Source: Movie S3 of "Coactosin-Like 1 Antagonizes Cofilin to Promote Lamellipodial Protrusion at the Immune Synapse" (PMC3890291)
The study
The authors deplete COTL1 (coactosin-like 1) from human Jurkat T cells with shRNA, put back normal or mutant versions, and film actin as the T cells meet antigen-presenting cells. The contact site between the two cells is called the immune synapse.

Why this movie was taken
It is the re-expression condition, in which a T cell depleted of its own COTL1 is given back wild-type COTL1. The Jurkat cells stably express GFP-actin (green). The partner is a Raji B cell stained with CMAC (blue) and loaded with the superantigen SEE, which stimulates the T cell. Transfected T cells were chosen by an mCherry marker, which is not shown as a separate panel. Four panels: blue channel (top left), green channel (top right), transmitted light, apparently DIC (bottom left), merge (bottom right). Confocal, one image every 20 s, about 33 min, started when the cells made contact. No clock is printed. Scale bar 10 µm.

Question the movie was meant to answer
In a T cell with wild-type COTL1 put back, how do the actin and the cell shape at the B cell contact behave over time?

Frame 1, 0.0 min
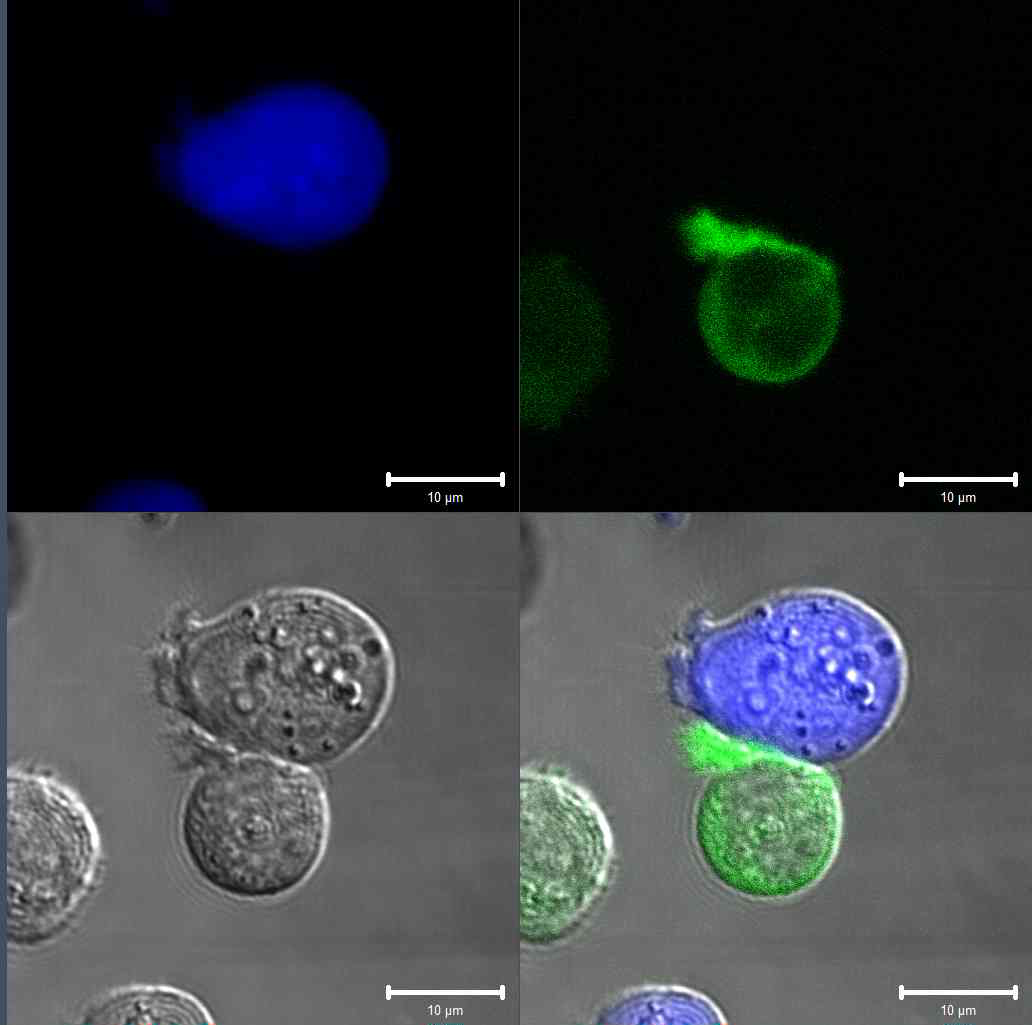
The T cell has already recognised the B cell and is directing its actin toward the contact. The Raji B cell, filled with CMAC, carries the superantigen SEE, which bridges its MHC class II to the Jurkat T cell's receptors. In T cells generally, this triggers Lck and ZAP-70 signalling through LAT and SLP-76 to Vav, Rac and WAVE2, so that Arp2/3 builds a branched actin sheet that spreads the T cell over its partner. That sheet must be continually assembled, protected and dismantled. COTL1 binds filaments and can compete with cofilin, which severs them, so the experiment asks whether restored wild-type COTL1 supports the protrusion and how long it lasts.

GFP-actin, which reports both monomers and filaments, is concentrated along the B cell-facing side and most strongly in a ragged protrusion at one edge of the synapse, reaching several micrometres beyond the round cell body. The rest of the cortex carries only a thin, dimmer rim, so the T cell is polarised, but lopsidedly: the opposite edge has little protrusion. The B cell is pear-shaped, with its own ruffled end on the same side, perhaps because it was crawling. A neighbouring, unattached GFP-actin cell shows only weak, diffuse signal.

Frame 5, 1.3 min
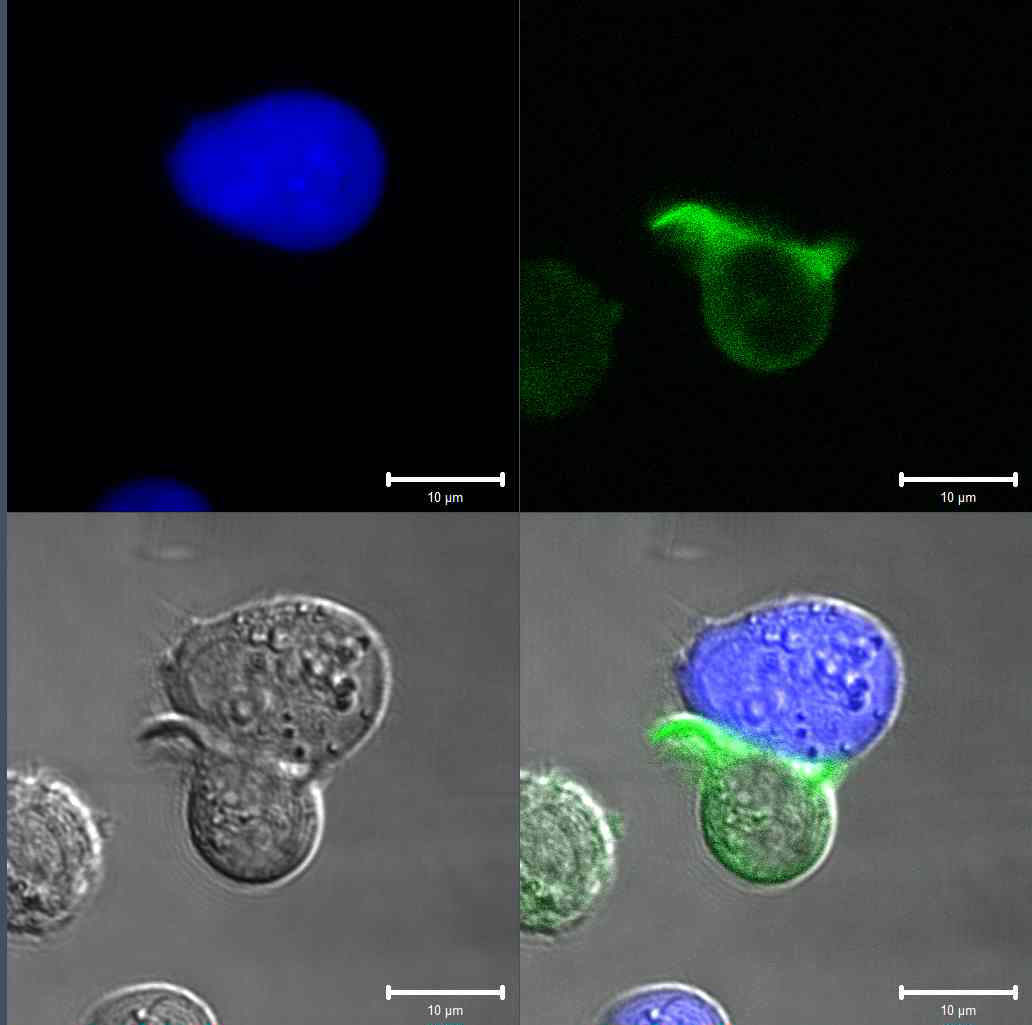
The T cell is turning its lopsided contact into a two-sided, spreading synapse. In the first 40 s its original protrusion fans out as a broad, ragged sheet. By 1.0 min that sheet appears as a thin, actin-dense blade along the B cell, and by 1.3 min its tip arches away from the B cell surface. A tip that assembles actin faster than receptors and integrins can anchor it would probably ruffle like this, though the sheet may also have rotated through the confocal slice.

The opposite edge, nearly bare at first, starts a small point at about 0.7–1.0 min and is now a bright wedge hugging the B cell. The actin-rich front thus spans roughly 18 µm, up from about 13 µm, wider than the cell body. GFP-actin dims around the distal cortex as the body narrows slightly, consistent with actin and membrane being drawn toward the synapse. Meanwhile, the B cell's ruffled end becomes smoother.

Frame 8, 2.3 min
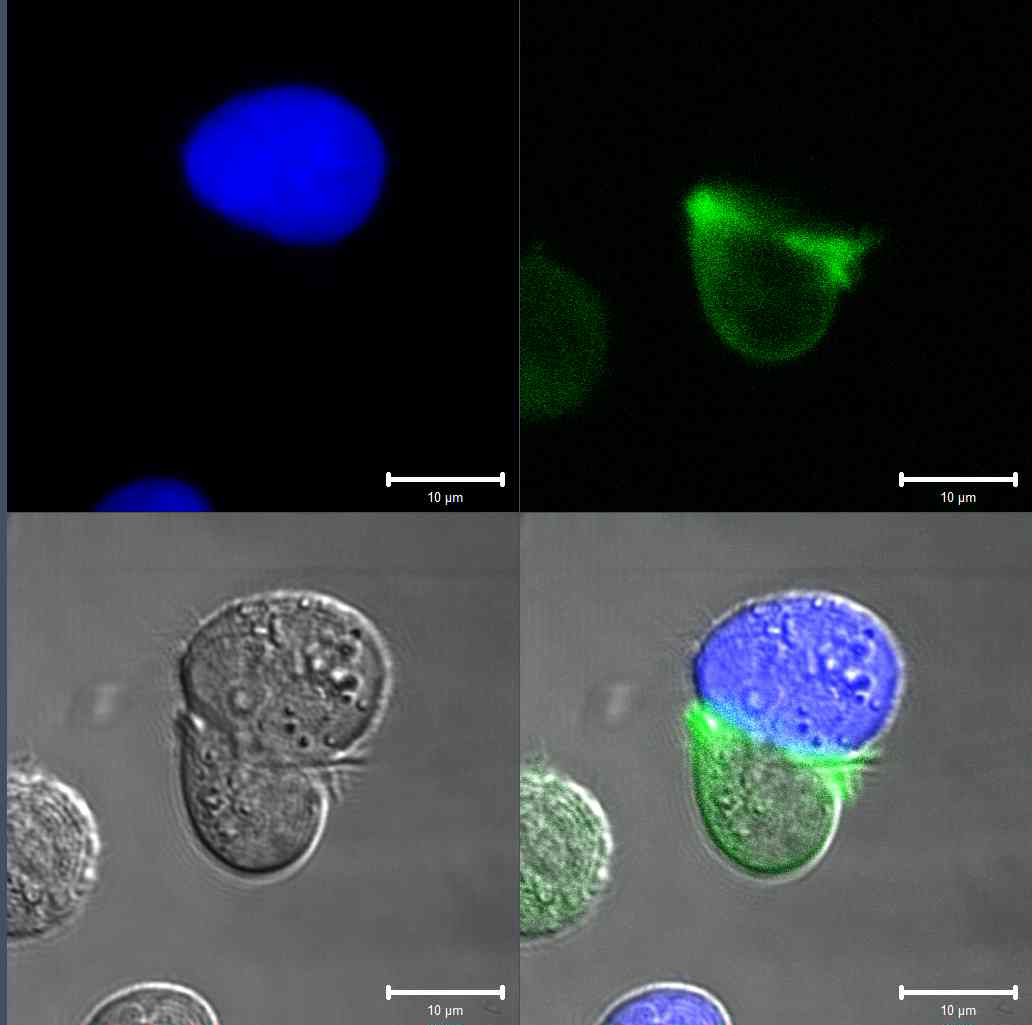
The T cell is replacing a poorly anchored ruffle with a front that grips the B cell. The arched sheet persists at 1.7 min, then reorganises quickly: by 2.0 min its free tip is a short remnant beside a new actin-rich point on the B cell surface, and by 2.3 min only a compact focus remains there, farther along the B cell. This supports the earlier idea of a weakly attached ruffle. Probably cofilin-driven disassembly and retrograde flow removed it while Arp2/3 assembly continued where receptors and LFA-1 could hold the sheet.

Actin at the opposite edge extends along the B cell and splays into ragged lobes, one folding back, so protrusion continues there too. GFP-actin is weaker between the two edges, which could be a peripheral actin ring seen from the side. The T cell body now flares smoothly into the contact, and the B cell has lost its pointed end. COTL1's contribution cannot be judged from this cell alone.

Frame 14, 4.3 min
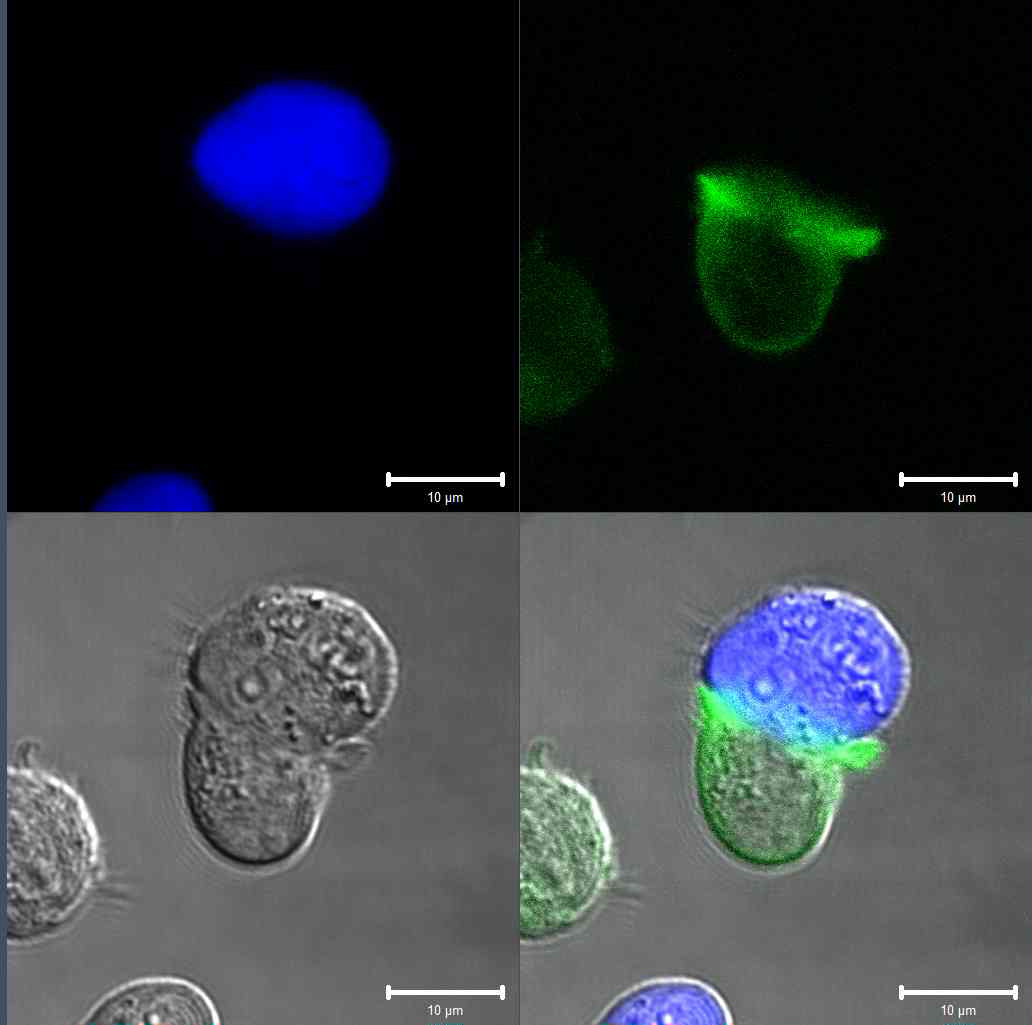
The T cell now holds its synapse at a steady width while continually rebuilding the actin at its edges. The actin-rich front still spans about 17 µm, so spreading has largely levelled off, but the GFP-actin has not settled into a static ring.

The edge that made the first ruffle broadens and pushes outward until about 3.3 min, then tightens into a sharp wedge against the B cell. The opposite edge turns over faster: its splayed lobes shrink by 2.7 min, a thin point grows by 3.0 min and curls away, and a fork appears at 3.7 min. One prong then disappears while the other becomes a single thick lobe, projecting past the contact. Cycles under a minute fit Arp2/3 assembly balanced by cofilin-driven disassembly, with COTL1 possibly shifting that balance.

GFP-actin also becomes more evident between the edges. This could be filaments spreading across the synapse, or a tilted contact bringing more of its face into the slice.

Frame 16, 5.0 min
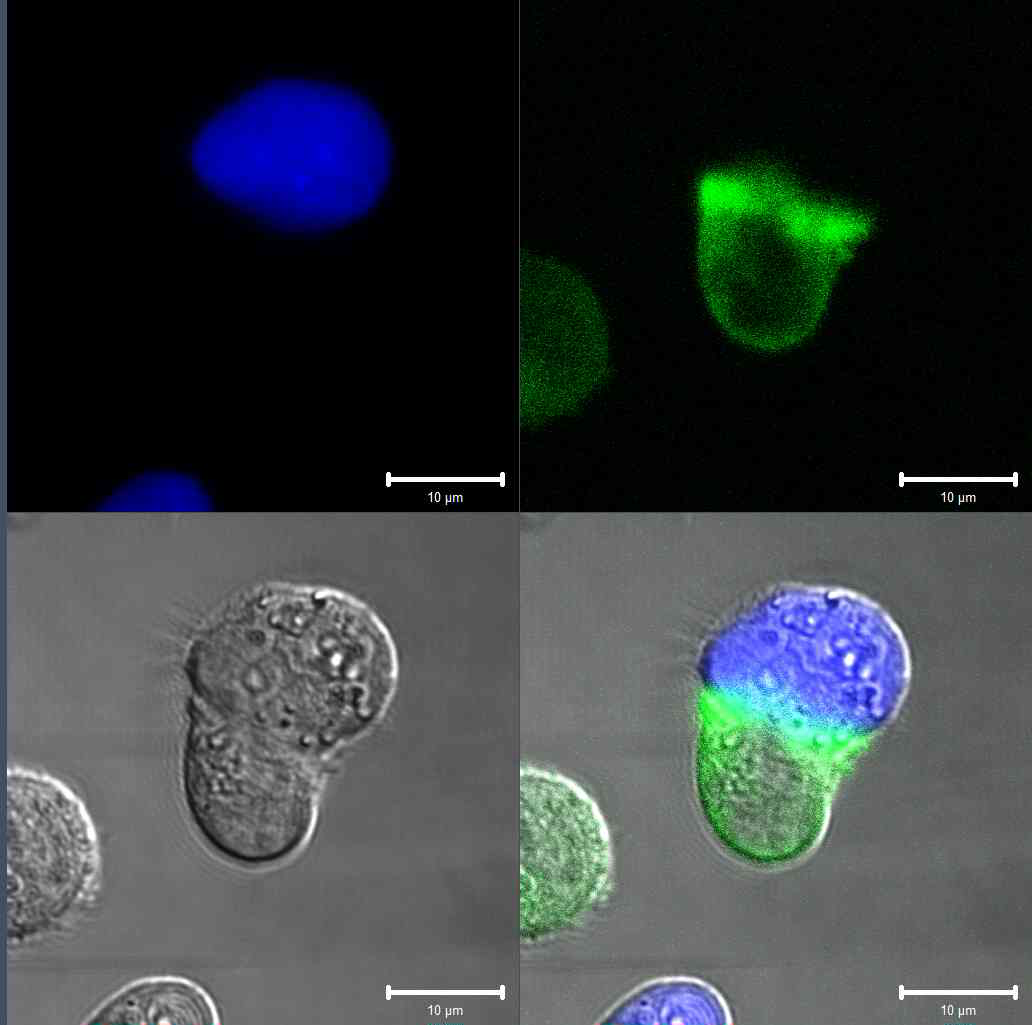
The T cell is pulling its loose lobe back against the B cell and keeping actin concentrated at both synapse edges. The thick lobe that projected past the contact at 4.3 min becomes a blunter flap, folded toward the T cell, by 4.7 min. By 5.0 min a tapered, actin-rich tip lies along the B cell, and only small frayed projections remain on the T cell's shoulder. Disassembly and retrograde flow probably remove the unattached part while receptor- and integrin-supported assembly persists at the membrane, as with the first ruffle. The synapse narrows only a little, to about 15 µm, so losing a protrusion does not collapse it.

The other edge's sharp wedge becomes a compact block, and GFP-actin looks stronger throughout the cell, but this is not a burst of assembly. The signal jumps about 1.4-fold in one frame at 4.7 min in the unattached cell as well, and CMAC drops in both B cells at almost the same moment, so the imaging settings changed. Scaled for that step, the synapse holds the same share of the T cell's GFP-actin, a little over half, as at 4.3 min.

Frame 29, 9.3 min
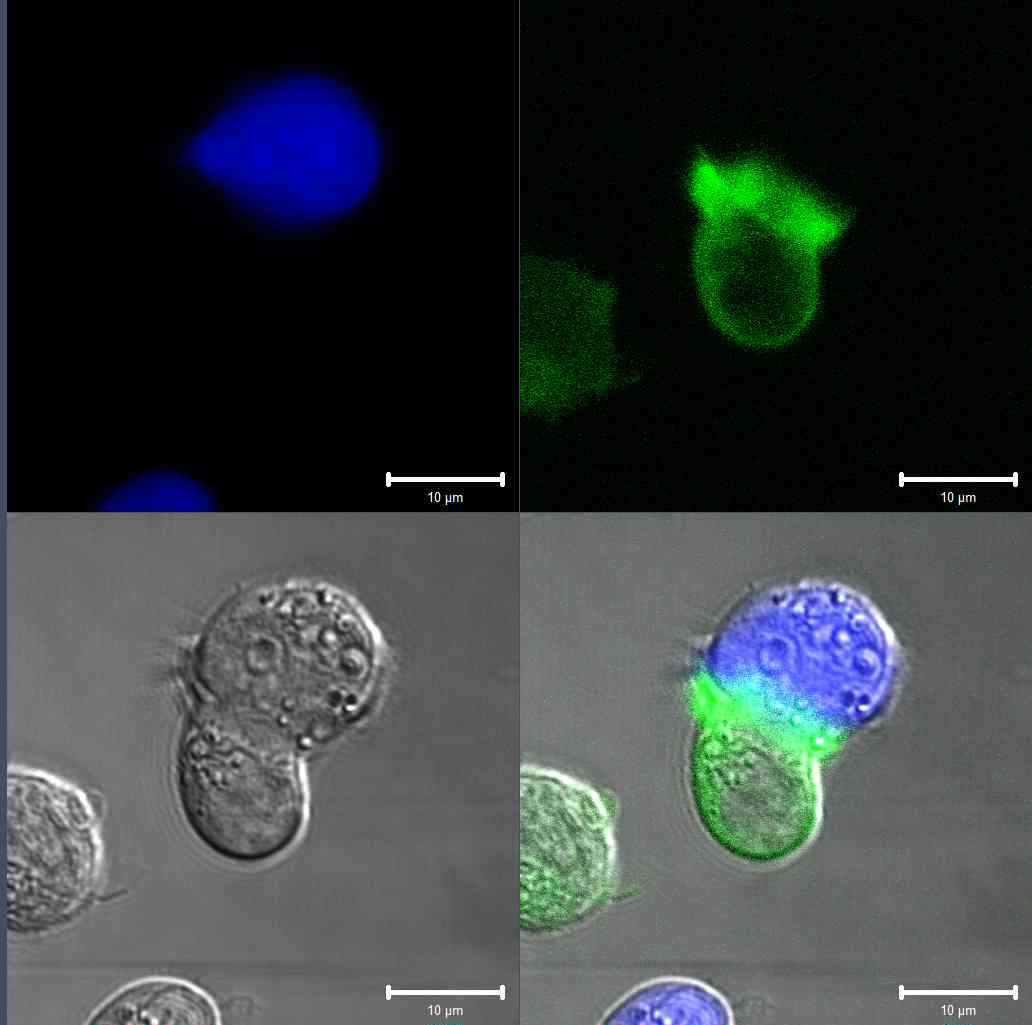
[9.3 min] The T cell is shifting from outward spreading to a more compact synapse, with actin across the contact as well as at its edges. From about 7.3 min, GFP-actin strengthens between the two edges, forming a thick, nearly continuous band by 9.3 min. The signal builds gradually, so retrograde flow may be carrying filaments inward while Arp2/3 keeps supplying the edges. A tilted contact seen partly face-on could also look this way, since the band overlaps the B cell.

The compact block at the first-ruffle edge sends a new point along the B cell by 6.3–7.3 min, then thickens again. The opposite tip shortens into a blunt wedge. The synapse narrows slightly, to about 14–15 µm, and the T cell body rounds up behind a shallow waist, perhaps through actomyosin contraction. A vesicle cluster sits beneath the contact, consistent with organelle polarisation. The B cell regains a pointed end. The unattached cell extends small protrusions, but its GFP-actin stays diffuse, so the strong accumulation is linked to contact.

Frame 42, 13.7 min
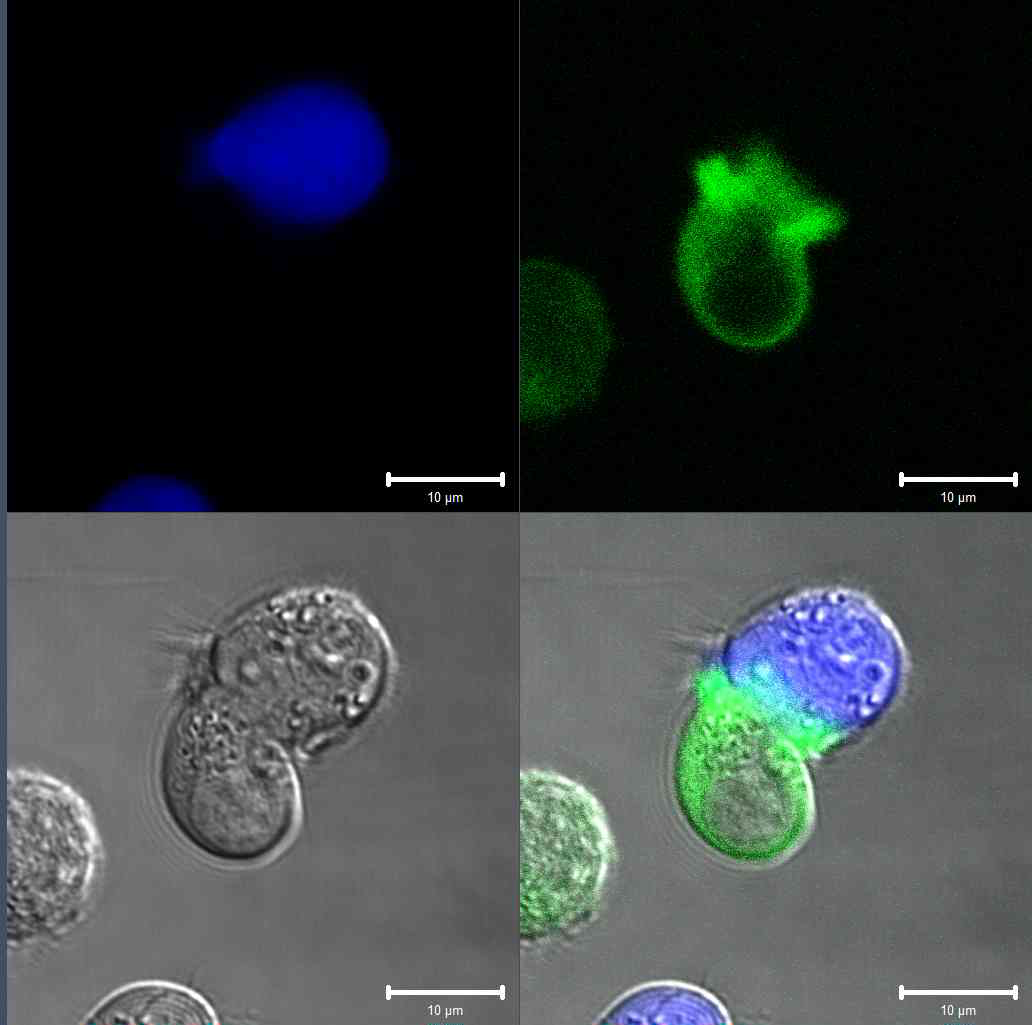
The T cell is moving from a near-continuous band of synaptic actin to one concentrated again at the two edges, without letting go of the B cell. The synapse stays about 14 µm wide. GFP-actin between the edges thins to a haze from about 12.3 min, probably because local disassembly outpaces supply. In other T cells, central clearing leaves a peripheral ring and eases vesicle delivery, but a changed tilt could also reveal this pattern.

The edges keep turning over. The first-ruffle edge extends a thin point at 10.7 min, loses it by 11.3 min and becomes a ragged, then lobed block. The opposite wedge becomes a distinct lobe, undercut by a deepening cleft, as if the body were withdrawing there while the actin-rich edge remains attached.

A round, GFP-actin-poor nucleus now stands out at the distal end, with a broad vesicle-filled cytoplasm between it and the synapse, supporting organelle polarisation, though the centrosome is unlabelled. The unattached cell withdraws its protrusions and rounds up.

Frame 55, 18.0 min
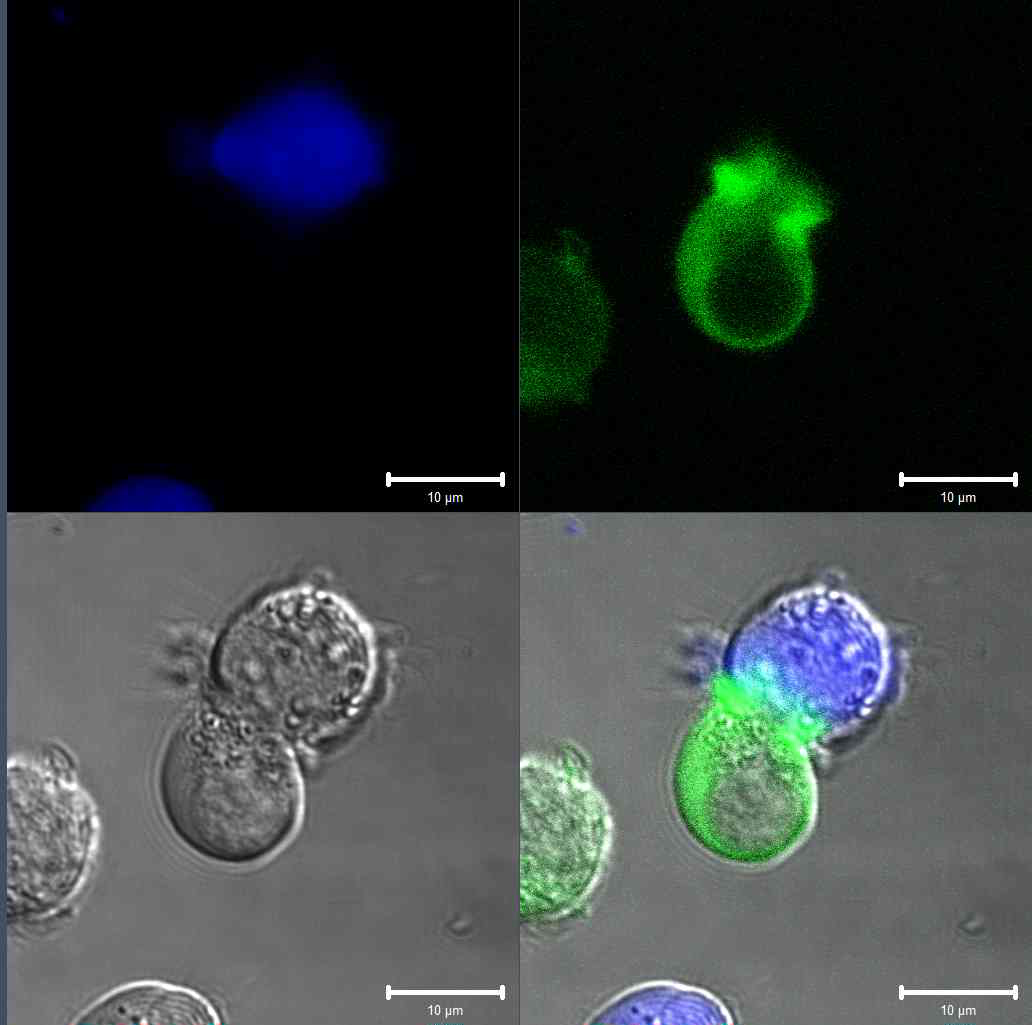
The T cell is drawing its synapse into a more compact contact while keeping actin-rich edges on the B cell. The edge opposite the first ruffle still reaches outward as a slender wedge at 14.3 min, then shortens from about 15 to 16.7 min and keeps only a small tip. The first-ruffle edge changes from lobes to a brief point at 16.0 min, then to a compact wedge. The actin-rich front therefore narrows from about 14 to 11 µm. Disassembly and inward flow, probably with actomyosin contraction, now outpace edge growth, though the remaining points suggest assembly continues.

Hazy GFP-actin persists between the edges, so central clearing is incomplete or the contact is tilted. The T cell body rounds up behind its waist, with vesicles still beneath the synapse, so organelle polarisation outlasts the broad spreading. The B cell becomes rounder in transmitted light and grows small surface protrusions. The unattached cell protrudes again without strong actin accumulation, so protrusion alone does not explain the synaptic enrichment.

